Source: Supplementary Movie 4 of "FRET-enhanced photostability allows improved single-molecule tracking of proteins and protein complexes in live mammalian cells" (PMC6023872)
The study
The authors pair a photo-convertible or photo-activatable fluorophore (donor) with a nearby acceptor dye, JF646, so that energy can pass between them by FRET, and test what this does to the donor's emission and to the tracking of single proteins and protein complexes.

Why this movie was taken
It shows the donor without the acceptor dye, for comparison with a companion movie in which JF646-tagged CENP-A is also present. Mouse embryonic stem cells express the centromeric histone CENP-A fused to mEos3.2. Pulses of 405 nm light (methods: 100 ms about every 6 s, low power) convert a few molecules to the red-emitting form, which is excited at 561 nm; bright spots are single converted molecules. One greyscale panel, oblique-angle illumination, 500 ms time resolution, played at 10 frames per second. About half of the file's 1000 frames are distinct, so frames probably repeat. No clock or scale bar; whether these cells are live or fixed is not stated for this movie.

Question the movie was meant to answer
Without an acceptor dye, where do single mEos3.2-tagged CENP-A molecules appear, how bright are they, and how long does each stay visible?

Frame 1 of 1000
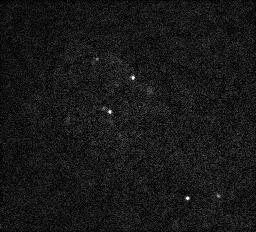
CENP-A is the histone H3 variant that marks centromeres: it replaces H3 in some centromeric nucleosomes and provides the platform on which the kinetochore assembles. In other work, CENP-A nucleosomes are among the most stable in the genome, and in mouse nuclei centromeres sit at the edges of clustered heterochromatin, the chromocentres. Here each CENP-A carries mEos3.2, whose chromophore is rearranged by 405 nm light into a red-emitting form. Weak pulses convert only a few copies, so most of the CENP-A in these stem cells stays unseen. With no JF646 nearby to take its energy, each converted donor should emit until it blinks or bleaches, giving the baseline for brightness and lifetime.

At this moment a handful of molecules are emitting: three bright, compact spots and two clearly dimmer ones. A freely diffusing histone would smear out over 500 ms, so the compact spots are probably CENP-A held in chromatin, though fixation would look the same. The dimmer ones may lie out of focus or have emitted for only part of the exposure. Faint haze around the upper group probably marks a nucleus, and the distant lower pair may belong to another; no nuclear or centromere marker confirms this. One frame cannot show how long any molecule lasts.

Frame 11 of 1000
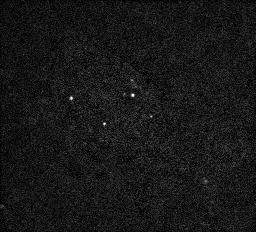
Single CENP-A molecules are turning over in view while each stays in place, so what changes is probably the fluorophores' emission, not the histones' binding. Every molecule seen at the start is dark at frame 11. The two bright ones in the upper group were lost within two frames. The bright one in the distant pair behaves differently: it shines through frame 5, is dark at 7, returns at the same place and brighter at 9, and is dark again now. Another molecule in the upper group lit up between frames 3 and 4 and still shines in the same spot, without obvious drift. That strengthens the reading of chromatin-held CENP-A, though fixed cells would look the same.

The lower molecule's return shows that going dark need not be bleaching. In other work, single immobilised mEos3.2 is detected repeatedly, with blinking cycles of seconds [PMC7536177], so it probably visited a dark state; a second copy at the same place is the alternative. A faint arc around the upper group supports a nuclear or cell edge there. Each 500 ms exposure fills about two file frames, so most of these molecules emitted for only one to a few exposures.

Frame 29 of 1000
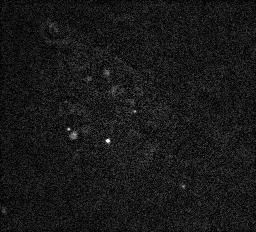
The CENP-A population keeps lighting up copy by copy at fixed places, and at least four sites light up again after going dark. The four compact spots of frame 11 are all gone by frame 17. One of them, dim at first, brightened by frame 14, was dark at 17 and emitted again at the same place at 20. Two of the molecules of frame 1 also return in place, the bright lower one at frame 15 and the dim one at the upper edge at 17. A site in the distant lower region shone at 20 and 23, was dark at 26 and is back now. Either one mEos3.2 blinked, or another copy at the same centromere was converted, since centromeres hold many CENP-A molecules; brightness alone cannot decide.

At frame 23 only one moderately bright, slightly diffuse molecule stands out, so emitters do not appear evenly, perhaps because conversion is pulsed. The brightest molecule now has kept its position since frame 26. A blurred signal near the cluster's edge has also stayed put, so it is probably bound CENP-A out of focus rather than a freely diffusing histone.

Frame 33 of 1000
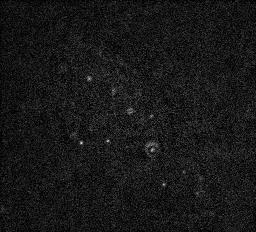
A fresh set of CENP-A molecules becomes visible almost at once, as expected if a 405 nm pulse has just converted several copies, though the pulse itself is not marked. Between frames 31 and 32, at least five emitters appear at previously dark sites, three of them in the distant lower region, which fits CENP-A spread over many centromeres and perhaps a second nucleus. One comes up as a ring with a bright centre. Its sudden appearance suggests a single molecule well out of focus rather than a ring-shaped structure.

Meanwhile the older emitters fade. The compact molecule beside the blurred signal is dark by frame 31. The blurred signal and the brightest molecule then weaken abruptly without moving. For the brightest, going dark partway through an exposure, or losing one of two overlapping copies, would explain the drop. Frames 32 and 33 look alike and are probably one repeated exposure, so they do not measure persistence.

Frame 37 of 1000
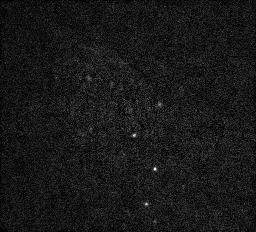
The CENP-A molecules seen now are almost entirely a different set, while the few that outlast the exchange stay in place. The compact emitters of frame 33 and the defocused ring are dark by frame 35, so these mEos3.2 labels probably bleached or blinked within an exposure or two. One molecule in the upper group holds its site throughout but weakens, consistent with bound CENP-A. The blurred signal at the group's edge, which had faded by frame 33, recovers at its old place at 35 and is gone by 36. Its dip and return fit blinking of one defocused copy, or two copies sharing the site, better than a histone arriving and leaving.

At frame 36, three bright molecules and two dimmer ones emit at sites dark at 35. This burst follows the last by only two exposures, about 1 s at the stated timing, too soon for both to be pulses about 6 s apart. My pulse reading at frame 32 is therefore less secure; faster conversion or blinking recovery may contribute. Frame 37 matches 36, probably a repeat.

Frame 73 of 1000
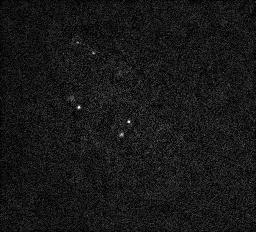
CENP-A keeps being revealed copy by copy, and the distant lower region now shows how steady its position is. One copy there is faint at frame 55, bright at 61, faint at 67 and dark now, without visible shift. A neighbouring signal is bright at 55, a trace at 61 and bright again at 67, but it comes from two sites less than two spot-widths apart: one alone emits at 59 and 61, the other alone at 67, and at 55 the signal lies between them, as if both were on. A third site shines at every exposure from 49 to 55. Two close copies switching independently, each at a fixed place, fit CENP-A held in one centromere or in adjacent ones, and mEos3.2 blinking or partial exposures add the brightness changes. Fixed cells would look the same.

A patchy ring at frame 67, gone now, is probably another defocused emitter. None of frame 37's bright molecules remains, and all the clear emitters now lie in the upper group. With so few active at once, chance can explain that shift without CENP-A moving.

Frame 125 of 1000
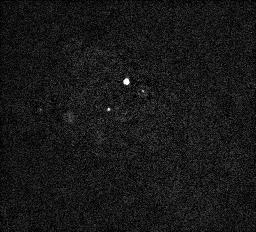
CENP-A sites keep lighting and darkening in place, and now one emits far more strongly than any other in view. It was dark in every exposure from 111 to 123. Several copies at one centromere, or in neighbouring centromeres closer than the resolution limit, may have been converted together. One molecule giving an unusually large photon yield, or a fluorescent contaminant, is also possible; stepwise loss would favour several copies.

Most of the signals that look persistent are really interrupted. The compact emitter of frame 73 is dark for three exposures and then shines again at 81, while its dimmer neighbour returns sooner; both are dark by 83. A new bright molecule holds its position from 79 to 89, apart from one dark exposure at 85, and is gone by 91. A blurred one nearby is lit at 89, dark from 91 to 97 and brighter in the same place at 99. In an isolated patch apart from both groups, a site flashes for single exposures or pairs at 75, 89, 91, 95, 105 and 116 without displacement. Blinking or a second copy could explain such returns; either way, the fixed positions argue for immobile CENP-A, in live or fixed cells.

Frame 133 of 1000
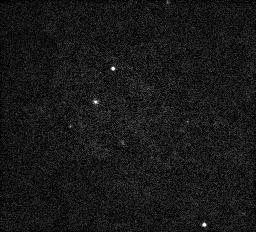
The exceptionally strong CENP-A signal switches off and back on rather than losing brightness in steps. It is dark at frame 127, re-emits at the same place at about half its former strength by 128, and is dark again from 131. A full dark exposure between the two levels fits mEos3.2 blinking. The weaker return could mean that one of two overlapping labels was lost, or that emission filled only part of an exposure, so the sequence does not count copies.

Elsewhere CENP-A is again revealed in place. A copy in the distant lower region is faint at 128 and grows brighter to 132. A weak, probably defocused one below the upper group is lit at 128, absent at 131 and back at 132. The blurred emitter at the group's edge stays put to 131 and is then lost. Of two bright molecules now in the upper group, one is new, but the other had shone at 121, 123 and 127, with dark exposures between and no displacement. Its on-off run is what one blinking label, or copies at one centromere, would give on immobile chromatin. Frame 133 matches 132, probably a repeat.

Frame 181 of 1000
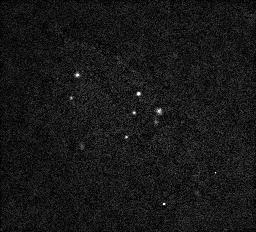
CENP-A keeps being revealed at places that have already emitted, which strengthens the case that the histone stays put while its label switches. Two upper-group sites that shine at frame 157 are dark at 165 and 173, and both emit again now without visible displacement. In the distant lower region, the bright site of frame 133 is dark at 141, bright at 149, dark at 157 and dimly lit at 165. Such repeated returns fit either mEos3.2 blinking or successive conversion of several copies at one centromere. Bound CENP-A allows both, and fixed cells would look the same.

Few copies were active at 141 and 173, but at least five compact emitters now shine in the upper group, beside a broader, grainy one that is probably out of focus. The burst fits a recent 405 nm pulse, though none is marked and recovery from dark states may contribute. The pinpoint far from the group is narrower than the other emitters, so it may be detector noise and not CENP-A.

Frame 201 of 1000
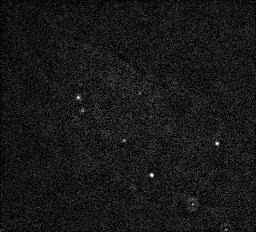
One CENP-A site in the upper group now gives the clearest run of on-off emission. Bright at frame 181, it is dark at 184, bright at 188, dark at 191, faint at 194, bright at 198 and faint now, with no visible drift. Such rapid repeats fit one mEos3.2 blinking, though several copies converted in turn at one centromere would also produce them. Another upper-group site, lit at 188, was dark from 191 to 198 and emits again in place. The bright molecule below the group shares its site with a weak emitter at 191.

In the distant lower region, one copy stays put from 191 to 198 while rising and fading. In the isolated patch apart from both groups, an elongated signal at 191 lies across two places that emitted separately at 185 and 187, so it combines two neighbouring copies and need not record motion. The ring now is another likely defocused emitter. Frame 181's pinpoint was gone by 184, leaving noise a reasonable explanation. A dark spell therefore need not mean that a molecule has bleached or dissociated.

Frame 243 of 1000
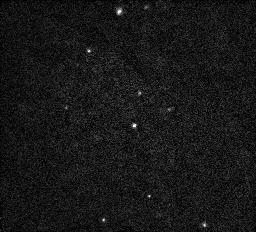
Most CENP-A labels still emit briefly, but two sites give long histories without visible displacement. The central signal, faint at frame 201, flickers on from 219 to 233 and is bright at 229, lost at 236 and moderately bright now. In all these exposures it lies slightly to one side of where the long on-off run of 181 to 198 was, so a neighbouring copy has probably taken over there. A copy lower in the upper group is dark from 208 to 222, then returns at 229 exactly in place. Blinking or another copy at the same centromere explains that return, and such positional memory fits chromatin-bound CENP-A. The two brightest emitters of frame 201 and the defocused ring were already gone by 208.

A weak, blurred signal beyond the upper group is the exception. It appears in nearly every exposure from 207 and shifts progressively between 229 and 241, so one moving object explains it better than different copies emitting in turn. It lies outside the visible outline of the cell, so it is probably debris or a loosely attached cell fragment and says nothing about centromeric CENP-A.

After few emitters at 236, several sites are lit now. The broadest, brightest one also lies outside the outlined cell, so its identity is uncertain.

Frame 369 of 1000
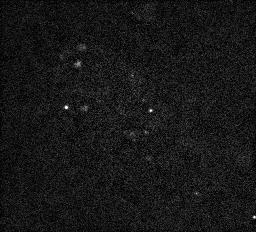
CENP-A in the distant lower region now gives the longest evidence of a fixed position. One site is lit in about four-fifths of the exposures from frame 243 to 325, roughly 20 s, always at the same place, with dark gaps of one to four exposures, and is dark from 327. Its fairly constant brightness between gaps fits one mEos3.2 entering short dark states, though copies emitting in turn cannot be excluded. A neighbouring site is bright near 264, returns briefly near 287 and 299, emits faintly around 349 and brightly from 363 to 367, and is fading now. At the upper group's edge, a site faint at 243 goes unseen until about 360 and is now bright in the same place, so long darkness does not mean CENP-A has left.

The upper group stays active: compact bright molecules appear near 287, 297, 317 and 329. One dim copy there is lit in every exposure from 285 to 311, about 7 s, a long run beside the mostly brief emitters. Two bright molecules now shine among several dim, blurred ones, probably defocused. Bleaching has therefore not exhausted the convertible pool.

Outside the cell's outline, the weak blurred signal moves further inward, now as a speck on a rounded haze, until about 345. It is a drifting body, not a set of bound copies.

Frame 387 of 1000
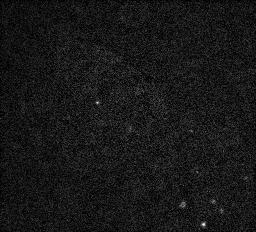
CENP-A activity swings between the two regions without evidence that the histones move. Every clear emitter of the upper group at frame 369 is dark by 372, and both bright and blurred copies are lost. The likely cause is many short-lived mEos3.2 labels, perhaps converted by one pulse and then bleaching or entering dark states, since CENP-A is unlikely to leave every site together.

The distant lower region now dominates. The site near the image edge is bright at 369, dark at 372, lit in place from 375 to 379, then lost. One dim neighbour is lit at 373 and 375, dark at 377 and lit once more at 379. Another site, bright at 375 and dark at 378, returns weakly now, while the brightest emitter has kept its position since 384. The small ring nearby is probably a defocused copy.

In the upper group, most emitters appear in a single view; one bright at 381 leaves only a trace in place at 384. These positions again support chromatin-bound CENP-A, with blinking and successive copies still indistinguishable.

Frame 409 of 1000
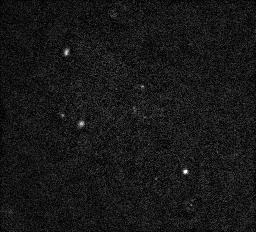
CENP-A falls completely dark only for single exposures and then reappears site by site, as expected when so few mEos3.2 labels are on that all can bleach or blink at once. All of frame 387's clear emitters, including the lower cluster, are dark at 389, and no molecule shines anywhere in that exposure or at 397. In between, one new copy near the centre of the upper group holds its place and brightens from 391 to 393, fades at 395, and after the second dark exposure is bright again at 399.

Positional memory survives these gaps. The defocused ring in the lower region, dark at 391, returns in place at 394. An upper-group site dim at 402 and dark at 405 is bright now, while a lower-region molecule has stayed bright and fixed since 405. Blinking or neighbouring copies at one centromere could explain the returns, again consistent with chromatin-bound CENP-A.

The elongated emitter now at the group's edge may be two unresolved copies or movement during exposure. A weak, blurred signal is seen again outside the cell's outline and again shifts slightly between 405 and 409; there it is unlikely to be centromeric CENP-A.

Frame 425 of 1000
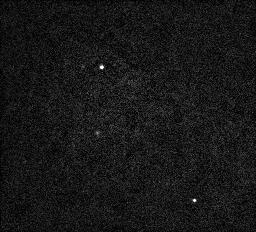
CENP-A sites again outlast the emission that reveals them: both bright emitters now are at places that lit and went dark within this interval. The upper-group molecule was weak at frame 417 and dark at 420, while the lower-region one was bright at 412, dark at 417, weakly lit at 419, dark at 421 and bright from 423. Another upper-group site, lit at 412 and dark at 417, returned bright at 420 and is now lost. None shows visible drift, so mEos3.2 blinking or successive copies at one centromere explains these returns more simply than CENP-A moving.

The lower region's brightest molecule from 409 is dark at 412, then returns weakly at 417 beside a brighter, separately resolved neighbour. Both are off in the next exposure, and only the neighbour comes back, dimmer, at 420. Two nearby copies therefore switch independently, perhaps within one centromere or in adjacent ones. Hence a return at nearly the same place need not be the same molecule, and bound CENP-A in live or fixed cells remains possible.

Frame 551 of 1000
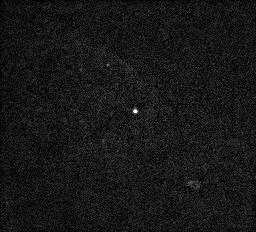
Fewer CENP-A copies are lit at a time: since frame 425 an average exposure shows about 1.4 bright spots, against 2.4 before. The pool of convertible mEos3.2 may be starting to run down through bleaching, though conversion could also have weakened. Frames 467 and 488 show only weak or blurred emitters, but these are gaps of an exposure or so, since compact molecules shine just before each. The distant lower region shares in both the activity and the gaps, with clear emitters at 461 to 465, 505, 517 and 523 to 527, so it has not drifted out of focus.

Where sites can be followed, CENP-A still holds its position. A blurred copy at the upper group's edge is dim at 509, brighter in place at 530 and dark now. The brightest molecule of 509, lit since 501 with dark exposures between, is off from 513, and a faint trace has returned at its site. The patchy, probably defocused signal in the lower region lies where a fainter smudge appeared at 488. These returns again fit blinking or neighbouring copies on chromatin.

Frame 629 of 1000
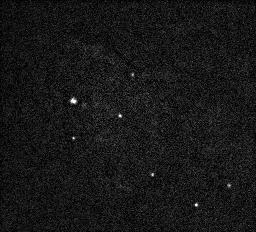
CENP-A can still be revealed across the field, so convertible mEos3.2 is not exhausted. Seven compact emitters are lit in frame 629, three of them in the distant lower region. That region already shone sharply at 616 while the upper group was dark, and one of its sites, lit then, has emitted without a break in every exposure to 629 at exactly the same place. The burst may follow a conversion pulse, though recovery from dark states could contribute.

CENP-A sites keep their places through dark spells too. Frame 551's brightest molecule goes undetected at 564, then emits weakly in place at 567 and 577. A blurred copy seen at 577 is not detected again. In the upper group, one site is lit at 605, 607 and 623, dark between, and shines again now with no shift. mEos3.2 blinking or successive copies at one centromere remain possible, on bound CENP-A in live or fixed cells.

The brightest emitter now is broad and lobed, probably because neighbouring copies overlap within the resolution limit.

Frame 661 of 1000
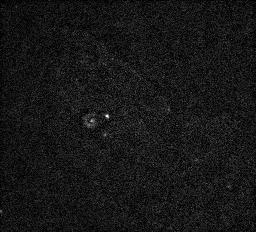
Two CENP-A sites emit far longer than the rest and are the best candidates for long-lived donors, while most other labels are lost quickly. The one in the lower region stays lit without interruption to frame 641, which completes 13 consecutive exposures, about 6.5 s. It is off at 643, back at 645 and dark from 647. The upper-group one is seen in every view from 629 to 650 but blinks off at 637 and 647, dims at 633 and 643, and is at its brightest at 649. Neither shifts by a measurable fraction of its width, which fits chromatin-bound CENP-A, although replacement by another copy cannot be excluded.

The broad, lobed signal is gone in the very next exposure, so its overlapping labels, if there were several, went dark together within one exposure rather than in visible steps. Two newly bright molecules join the long-lived upper site at 650, yet at 656 no compact bright molecule remains. The quiet is brief. A bright molecule appears at 659, and by 661 a different compact one shines beside a ring with a bright centre, probably another defocused copy, while a lower-region site last lit at 631 returns faintly.

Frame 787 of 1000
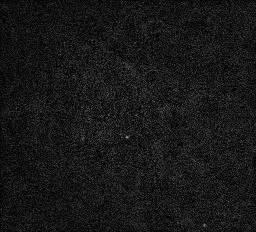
CENP-A is now revealed only a copy or two at a time in most exposures, so partial depletion of convertible mEos3.2 is plausible, although bursts still occur, as at 759. Every bright emitter of frame 661, including the defocused ring, is dark at 682, when only dim signals remain. The molecule at 703 is still bright and compact, so the scarcity there is not simply lost focus; it is dark by 724.

The upper-group site that emitted through 629 to 650 keeps returning, at 667, 679 to 695, 709, 723, 747 to 769, 777 and 783, always within a small fraction of its own width. So steady a place over about a minute fits several copies at one centromere or a label with long dark states, but a contaminant fixed to the glass would look the same.

The other persistent signal lies at the far edge of the distant lower region. It flickers from 724 to 769, with only short gaps such as the one at 765, when a clearly separate site in that region is lit. From 777 it comes from a second place slightly to one side, and at 773 it lies between the two, as if both were on. Two neighbouring copies switching independently, perhaps at one centromere, explain this better than motion or localisation error.

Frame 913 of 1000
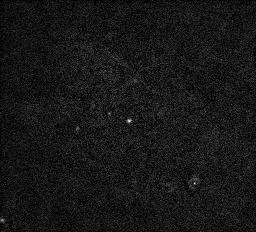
CENP-A can still be revealed brightly late in the recording, so mEos3.2 is not exhausted, even if fewer copies are lit at a time. After the few weak emitters at frame 787, a bright molecule appears in the upper group at 808 beside a blurred spot and a patchy ring, probably defocused copies. Only dim signals remain at 850, but two bright neighbours light in the next exposure and several compact molecules shine at 871. Very strong emitters at 873 and 892 lie outside the upper cell's outline, so they are probably not centromeric CENP-A of that nucleus.

Positional evidence comes from sites that return. The long-lived upper-group site emits again at 805, around 829, 845 to 859 and 869 without shift. In the distant lower region, a compact molecule shines from 863 to 869 close to where the long uninterrupted emitter stood near frame 630, though marginally offset, so a neighbouring copy is likely. On one side of the upper group, dim signals at 829 and 850 lie close to two resolved emitters at 871; neighbouring copies switching in turn would explain this, though small live-cell motion could too.

The lower region now shows a ring with a bright centre, again probably one defocused CENP-A. A molecule far from both groups may belong to another nucleus or be a contaminant.

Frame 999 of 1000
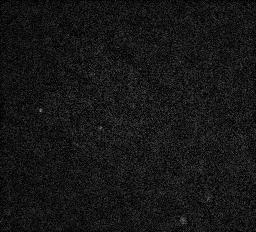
CENP-A sites still light in bursts to the end of the recording, but new bright emitters arise only about half as often as in the first minute and a half, so the pool of convertible mEos3.2 is probably part depleted and not exhausted. Every clear emitter of frame 913, including the lower ring, is dark by 927. At 942 at least five compact molecules shine in the upper group, with one bright molecule in the lower region and one in the isolated patch apart from both groups. Most are lost by 956, yet single strong emitters follow, at 955 in the lower region and, among the brightest of the whole recording, in the upper group at 963. Frame 999 shows just a few dim emitters at other sites.

Positions again hold. One copy lit at 927 is dark until it returns in place at 942, beside a blurred emitter that becomes compact and brighter with little shift. Another site, first lit at 939, flickers in place to 957. This fits chromatin-bound CENP-A, with neighbouring copies switching independently.

Overall, without JF646, CENP-A appears at fixed sites that tend to re-emit within seconds, with variable brightness and mostly single-exposure emission. These durations belong to the fluorophore, not to CENP-A residence, and live or fixed state remains undecided.

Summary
CENP-A marks centromeres by replacing histone H3 in some of their nucleosomes. Weak 405 nm pulses convert a few mEos3.2 tags at a time, so the CENP-A population is revealed copy by copy while most stays dark. Two regions, within two adjoining outlined cells, contain about 90% of bright emitters; the rest lie in small patches outside them. At frame 1 five molecules shine, and all are dark at frame 11. Emission then flickers from exposure to exposure: bursts (33, 181, 243, 629, 941) alternate with exposures holding little or nothing (389, 397, 443). Sites switch on, dim, vanish and often return without visible drift, as one lower-region site does from 243 to 325. This suggests chromatin-held CENP-A whose fluorophores blink or bleach, although fixed cells would look the same. New bright emitters become about half as frequent by the end, but a strong one at 963 shows that convertible tags remained. With about 500 distinct 500 ms exposures, the recording covers roughly four minutes.

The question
The movie largely answers. Without acceptor dye, CENP-A molecules appear as scattered spots in the two regions, many at recurring sites. Brightness varies: the middle half of the bright events spans about a twofold range, a few spots clip the display (125), and blurred or ringed emitters are probably out of focus (33, 661). About 70% of roughly 1,200 bright events last a single exposure; the mean uninterrupted run is 1.5 exposures, about 0.8 s. The longest are about 7 s (upper group, 285–311) and 6.5 s (lower region, 617–641). Blinking sites last longer overall: one is lit in most exposures for about 20 s (243–325), another returns at one place for over a minute (605–869). Isolated mEos3.2 on glass (Supplementary Movie 1) gives similar runs, about 1.6 exposures, so these times belong to the fluorophore and not to CENP-A binding. The companion movie with JF646 gives slightly longer runs, about 1.8 exposures, but in other cells, so that comparison is weak. Brightness is uncalibrated.

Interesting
First, sites re-emit after dark spells (181–201, 243–325), mostly within about 20 s. The chance that a spot is lit at the same place one, two, three or five exposures later (24, 17, 13 and 10%) nearly matches isolated mEos3.2 on glass (25, 15, 13 and 8%). Blinking alone can therefore explain most returns; I am fairly confident, although illumination differs. Some sites are instead two close copies switching independently (45–67, 719–787), perhaps at one centromere; a centromere marker would test it.

Second, new emitters do not follow a 6 s rhythm. They are commonest about every second exposure, near 1 s, in both halves of the movie. Faster conversion, or displayed exposures that are not consecutive, would explain this; the latter would change every duration above. Laser timing records would decide.

Third, the strongest site (125) does not fade in steps: it is dark at 127, weaker at 129 and dark by 131. Blinking fits; overlapping labels remain possible, with low confidence because it happened once.

Fourth, a blurred signal outside the outlined cells drifts as one rounded hazy body (about 207–345). It is probably debris or a loose cell fragment and not mobile CENP-A, with moderate confidence; untagged cells would test it.

